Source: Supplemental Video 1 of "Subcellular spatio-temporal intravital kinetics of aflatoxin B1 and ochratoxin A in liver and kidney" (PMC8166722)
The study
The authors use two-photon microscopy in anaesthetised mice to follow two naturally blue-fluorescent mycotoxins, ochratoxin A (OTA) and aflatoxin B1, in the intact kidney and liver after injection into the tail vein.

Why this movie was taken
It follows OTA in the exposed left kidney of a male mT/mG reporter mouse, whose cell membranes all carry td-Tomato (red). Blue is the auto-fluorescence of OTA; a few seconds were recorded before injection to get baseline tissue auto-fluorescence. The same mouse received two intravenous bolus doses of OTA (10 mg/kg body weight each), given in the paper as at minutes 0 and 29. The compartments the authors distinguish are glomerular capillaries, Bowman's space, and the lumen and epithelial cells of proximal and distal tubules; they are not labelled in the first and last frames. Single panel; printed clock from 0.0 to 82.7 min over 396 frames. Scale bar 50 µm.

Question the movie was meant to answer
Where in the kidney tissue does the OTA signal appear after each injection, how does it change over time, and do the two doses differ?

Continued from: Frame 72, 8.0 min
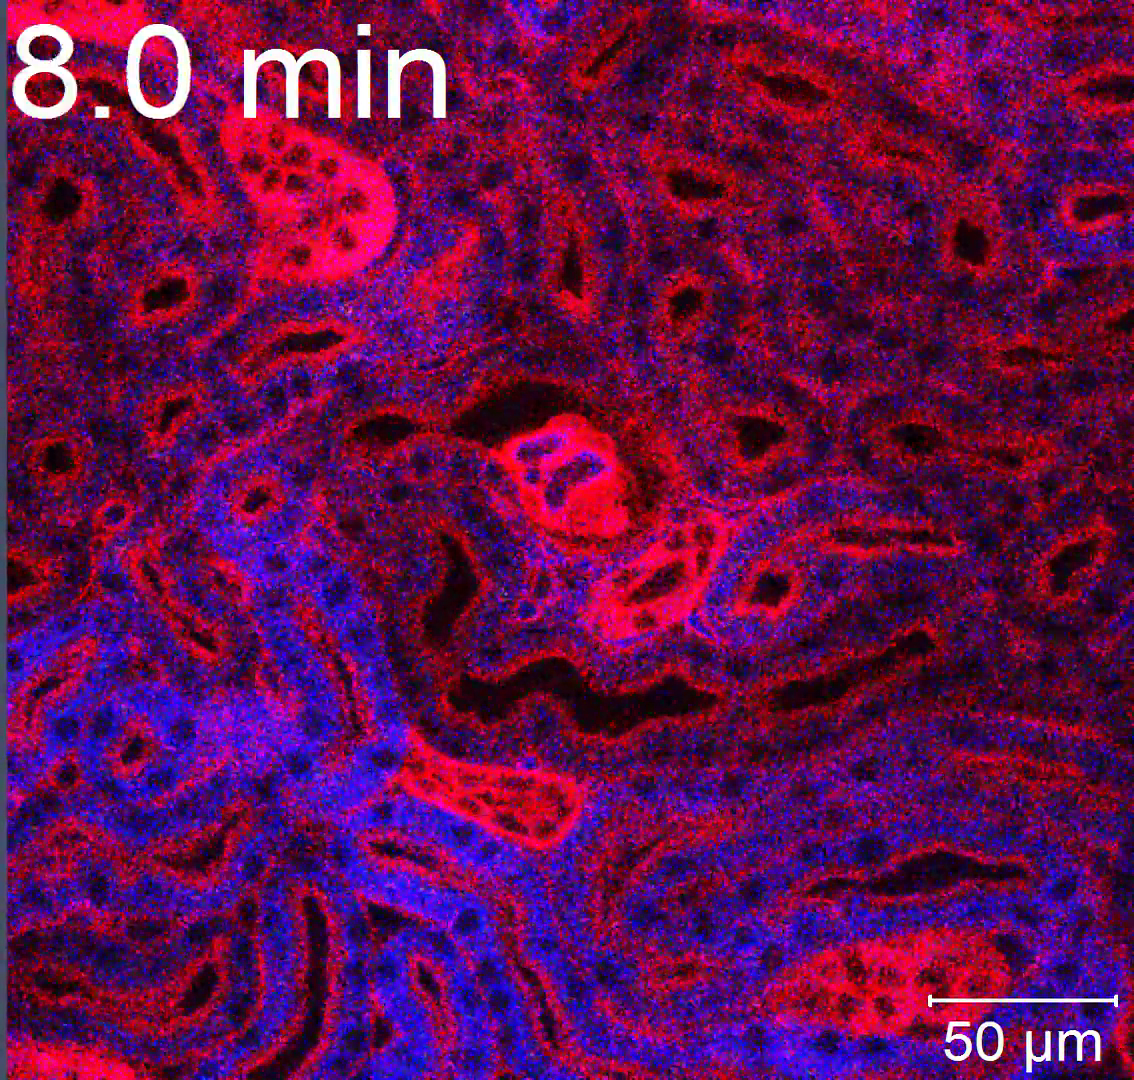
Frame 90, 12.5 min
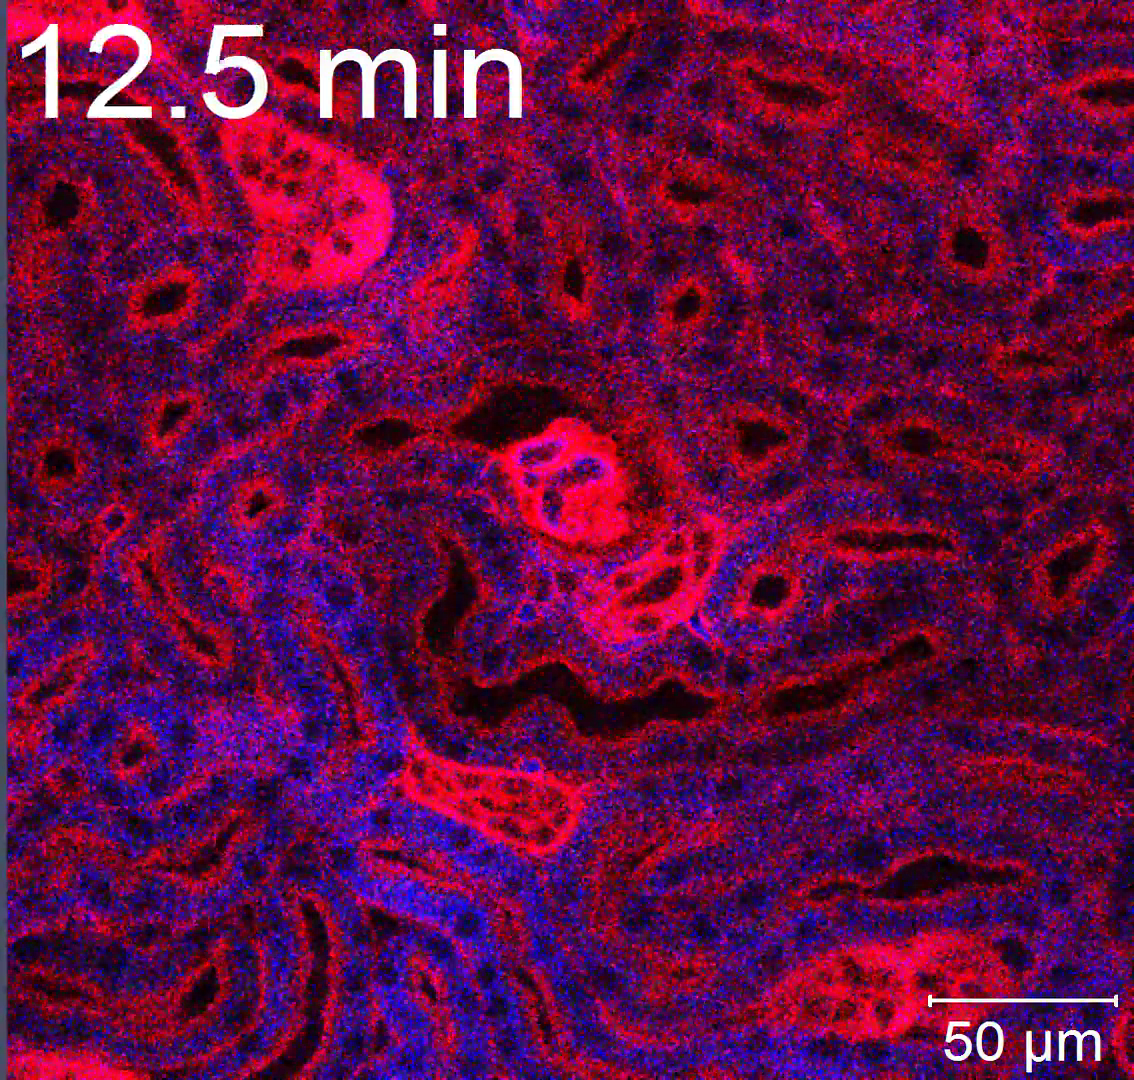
The strong accumulators keep unloading OTA, and their advantage over the weak tubules has shrunk to a modest residue before the second dose. Between 8.0 and 12.5 min their cytoplasm dims gradually, without a sudden drop, as expected if efflux continues while little free toxin is available for uptake. The cells are not all losing it equally. The long tubule leading to the compact, td-Tomato-rich segment fades markedly, while the epithelium along that segment's other side, similarly bright at 8.0 min, now holds the strongest signal. Uniform photobleaching alone would not separate these neighbours, so differences in efflux or intracellular binding probably contribute.

OTA persists in the glomerular capillary loops and nearby small vessels, so the plasma pool outlasts much of the epithelial load. Albumin binding probably holds it there, and may also enhance OTA fluorescence, so relative brightness need not equal relative concentration. Bowman's space and the tubular lumens remain dark, leaving secretion versus return to blood undecided.

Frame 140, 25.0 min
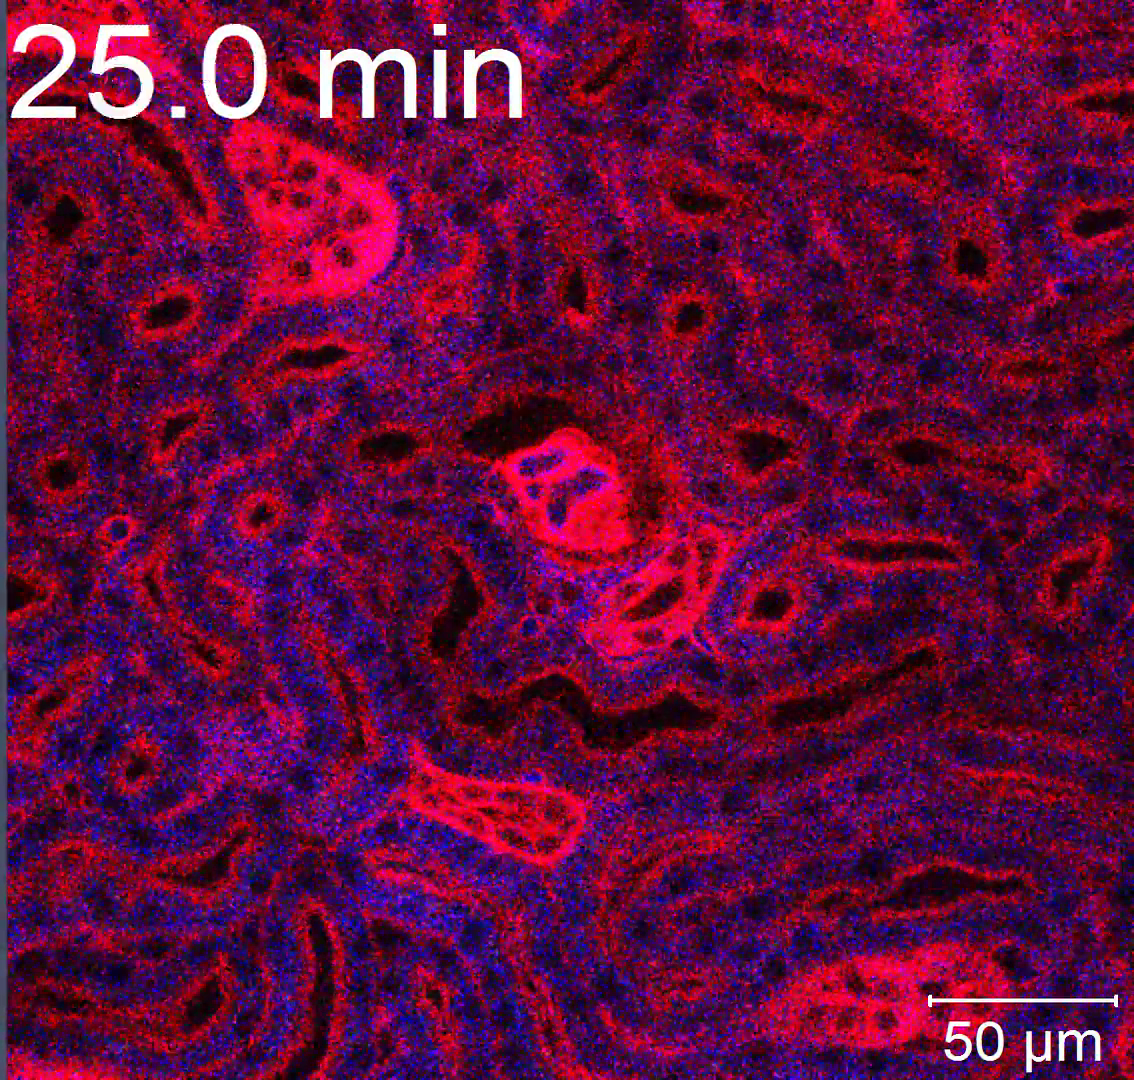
The strong accumulators have finished most of their unloading, and the gradient between blood and cells now looks reversed compared with early loading in most of them. Washout has almost stopped since about 21 min, leaving roughly a fifth of the peak signal above baseline in the slow coils and over a third in the epithelium beside the td-Tomato-rich segment, brightest at 12.5 min, which still stands clearly above weak tubules. This slowing fits emptying of a finite cell pool down to a bound remnant, or a balance with slow uptake from plasma.

OTA still clearly marks the glomerular capillary loops and small vessels, while Bowman's space and tubular lumens stay dark. Plasma toxin therefore persists, but probably almost all bound to albumin and poorly available to filtration or OATs.

The second dose will not meet a toxin-free animal. By rough estimate, 10 mg/kg mixed into plasma alone approaches albumin's molar concentration, so binding sites already occupied could leave more of the next bolus free. Tubule structure looks unchanged, giving no visible sign of acute injury.

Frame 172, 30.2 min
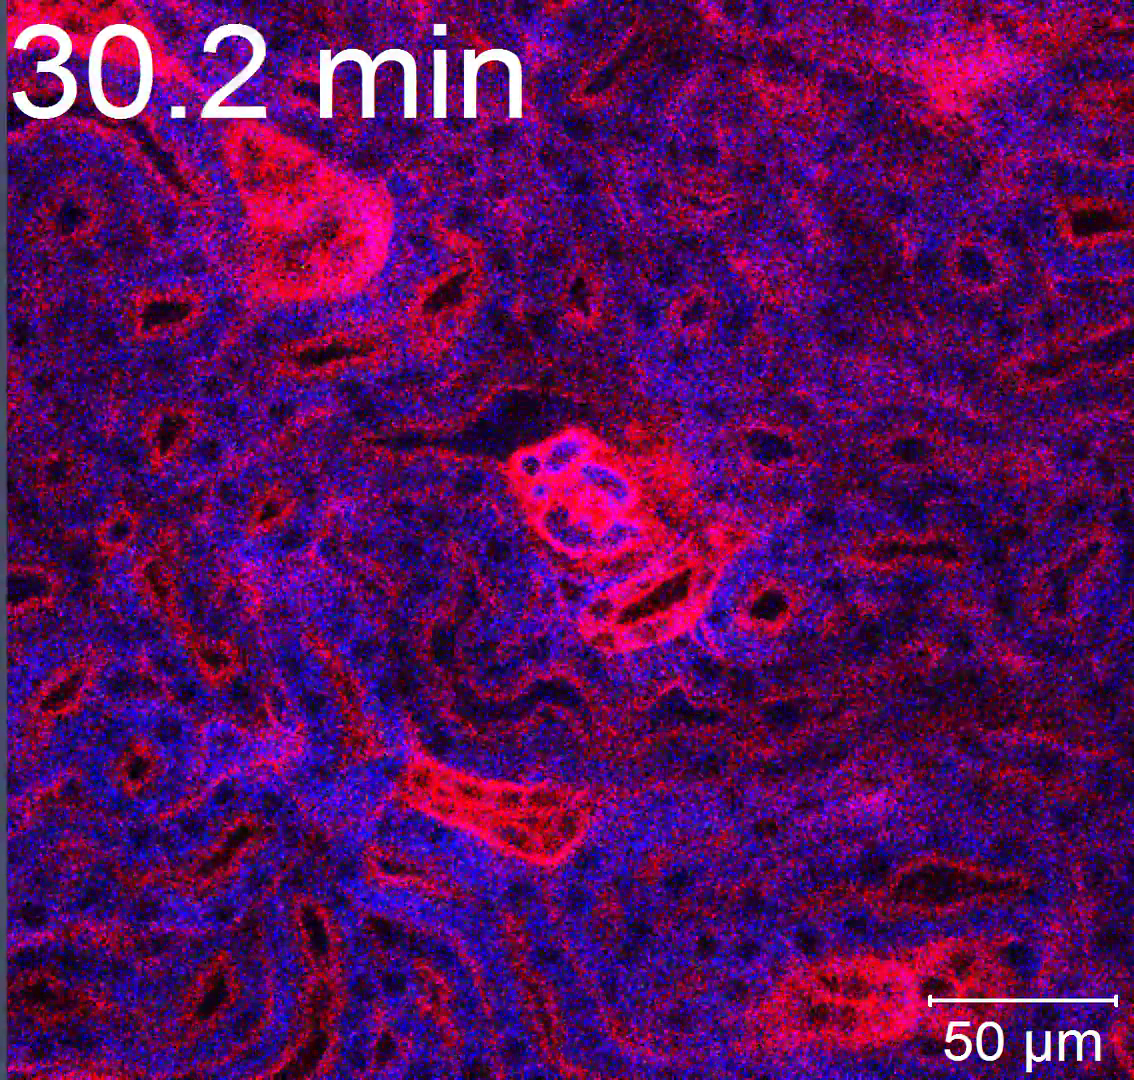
The second OTA bolus repeats the filtration pulse and starts another round of epithelial loading. Cells change little through 29.9 min; near 30.0 min OTA fills glomerular capillaries and vessels between tubules, and Bowman's space and the winding lumen within about 2 s. Filling of the same path supports the winding tube being early proximal. Seconds later the pulse again reaches lumens of many other weak tubules but not those of the strong accumulators. By 30.2 min Bowman's space and the winding lumen have lost well over half of it. The open lumen of the td-Tomato-rich segment against the tuft stays dark, as expected if it is distal and filtered toxin has not arrived.

The luminal pulse is about as bright as the first, giving no sign of a much larger filtered fraction despite albumin already carrying toxin. Brightness is only a rough guide to amount.

Epithelial OTA rises across many tubules, most clearly among the earlier strong accumulators, so uptake still works.

The winding lumen narrows slightly as the pulse passes, as it also did briefly after the first bolus, while Bowman's space stays near its earlier size. A short dip in filtrate flow could do this, but slight tissue movement remains possible.

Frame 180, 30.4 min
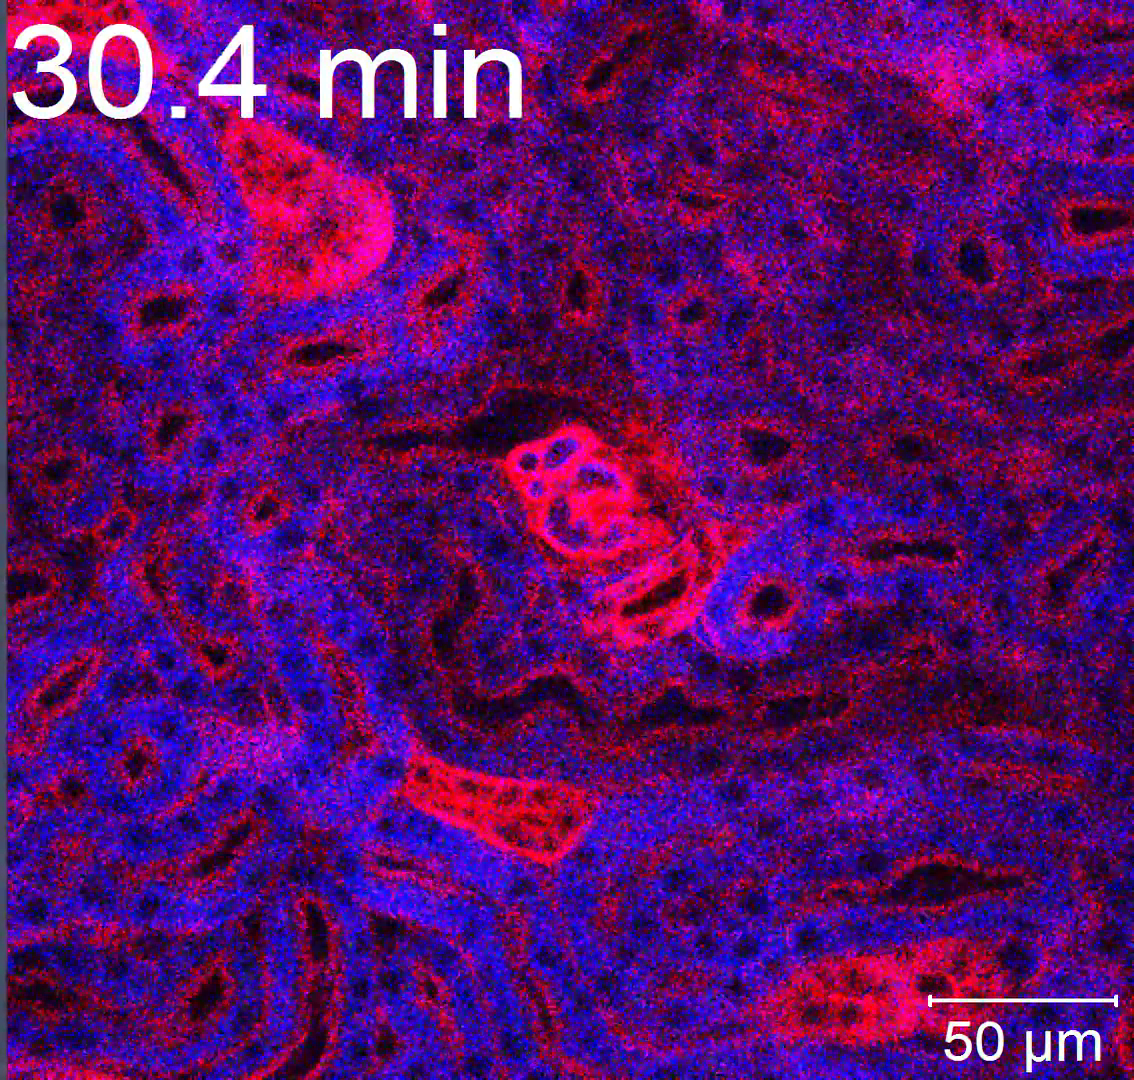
The same tubules that accumulated OTA after the first dose are loading it again, so selective uptake survived the first exposure and is working within seconds of the second pulse. Between 30.2 and 30.4 min, signal climbs progressively in the tubule beside the glomerulus and in those around the compact td-Tomato-rich segments, including a curved tubule that stayed inconspicuous during late washout. Their lumens remain dark and nuclei stand out as darker spots, which again fits basolateral uptake into cytoplasm, probably through OATs. Repeated sorting by tubule points to stable differences between segments, although local blood supply could still contribute.

The winding segment's wall stays weak even after a second exposure to filtered OTA, and its lumen keeps clearing, with only a trace left. That lumen narrows slightly further and then returns to about its width at 30.2 min, too small a change to show altered flow. Whether this dose loads cells more heavily is not yet clear.

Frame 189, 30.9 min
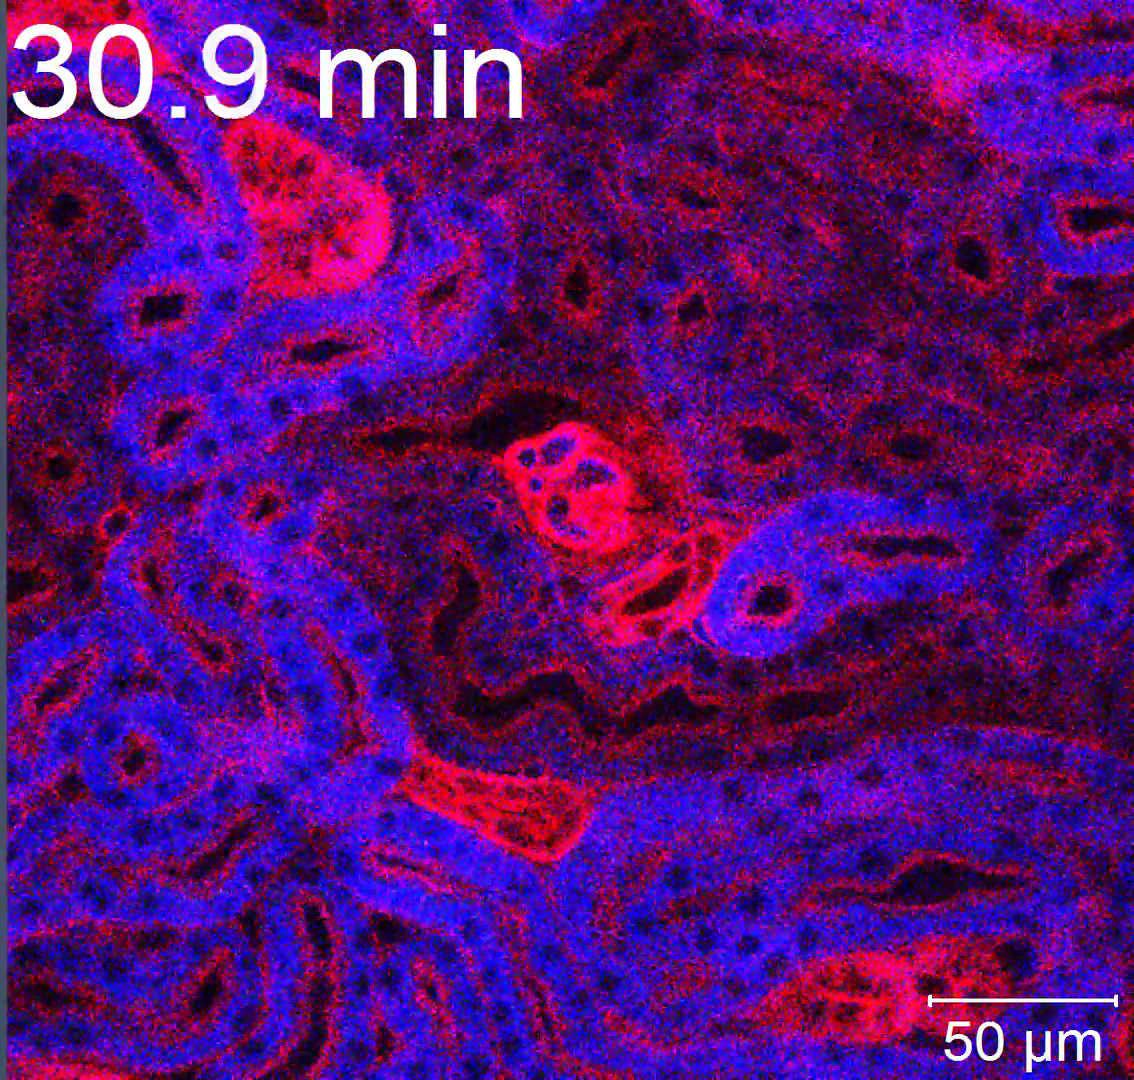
The strong accumulators are now pulling clearly ahead of their neighbours, completing the same sorting seen after the first dose. Between 30.4 and 30.9 min, OTA climbs smoothly in the tubule beside the glomerulus, the coiled tubules running from one td-Tomato-rich segment to the next, and the long tubule below the winding segment. Over the same seconds the winding segment's wall and much of the tissue beyond the tuft fade slightly.

The glomerular capillary loops also dim, although a slight depth change may contribute. Cells gaining toxin while plasma signal falls points to concentrative uptake, probably by OATs, or strong intracellular binding, rather than passive equilibration. The weak tubules' brief signal was probably a small, reversible load.

Loaded cytoplasm still surrounds darker nuclei and dark lumens, so toxin enters without visible luminal supply or secretion. Sorting within about a minute of the pulse, much as before, gives no sign that the first dose impaired or saturated uptake. Whether the peak will be higher remains open.

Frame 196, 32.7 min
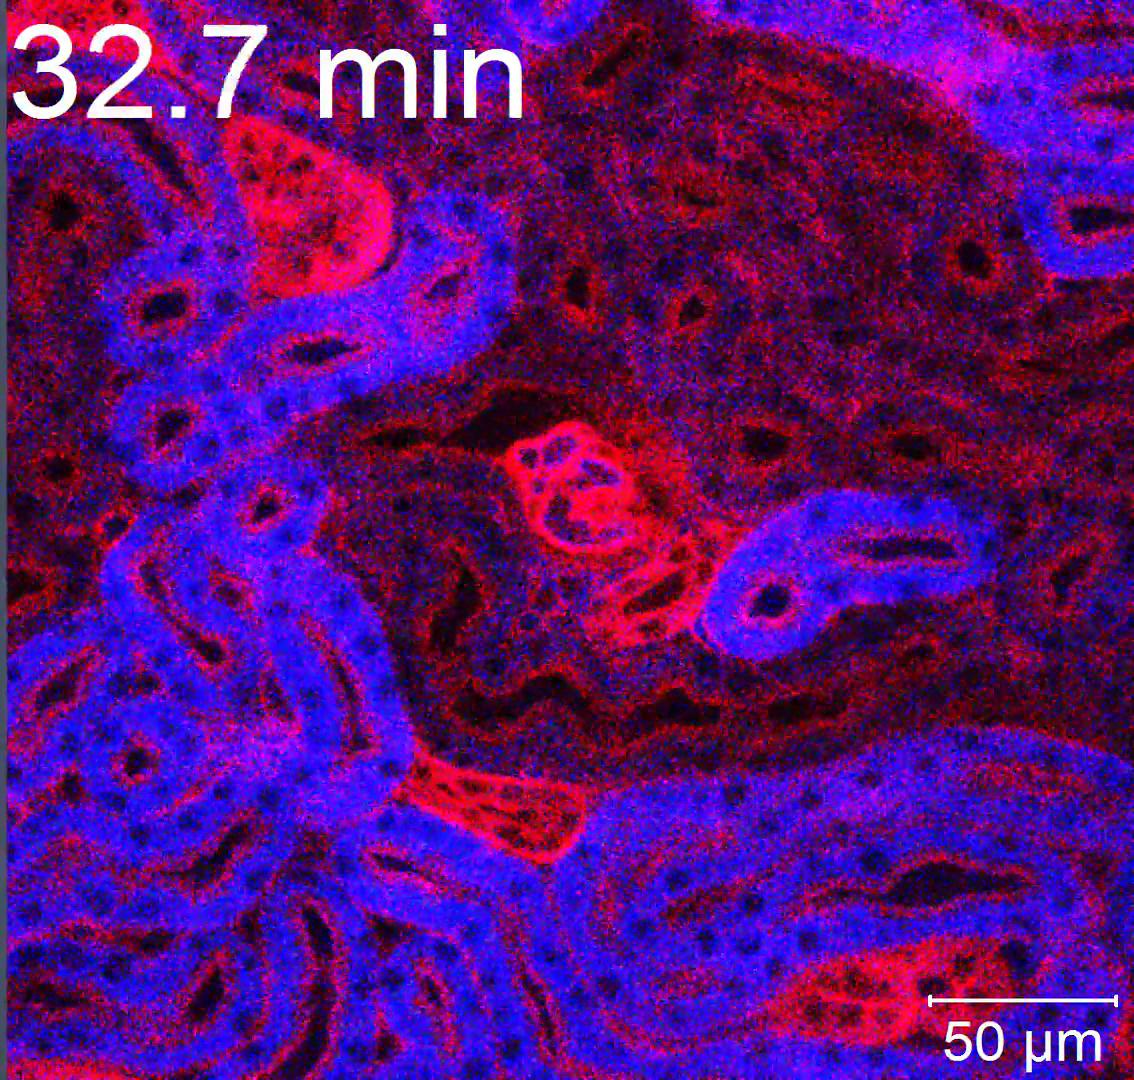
The strong accumulators now hold more OTA than they did at any time after the first dose, most clearly in the slow coils. At 32.7 min, 2.7 minutes after the second pulse, signal above baseline in the coils around the td-Tomato-rich segment below the winding tubule already exceeds the first peak by about a fifth or more, and is still rising. The tubule beside the glomerulus passes its first peak only slightly and has levelled off since about 31.9 min. After dose one this tubule was already losing toxin at a similar delay, while the slow coils were near their peak. A higher free plasma level feeding the OATs would explain the larger load, although residual toxin and saturated efflux could also contribute. The brightest cells begin to exceed the detector's range, so the difference may be underestimated.

Nuclei remain darker than cytoplasm and lumens stay dark, so secretion is still not visible.

Weak tubules, including the winding segment, fade, and the compact, probably distal segments lose some of their slight OTA signal, as expected where uptake or retention is low. Their neighbours' opposite change argues against general dimming.

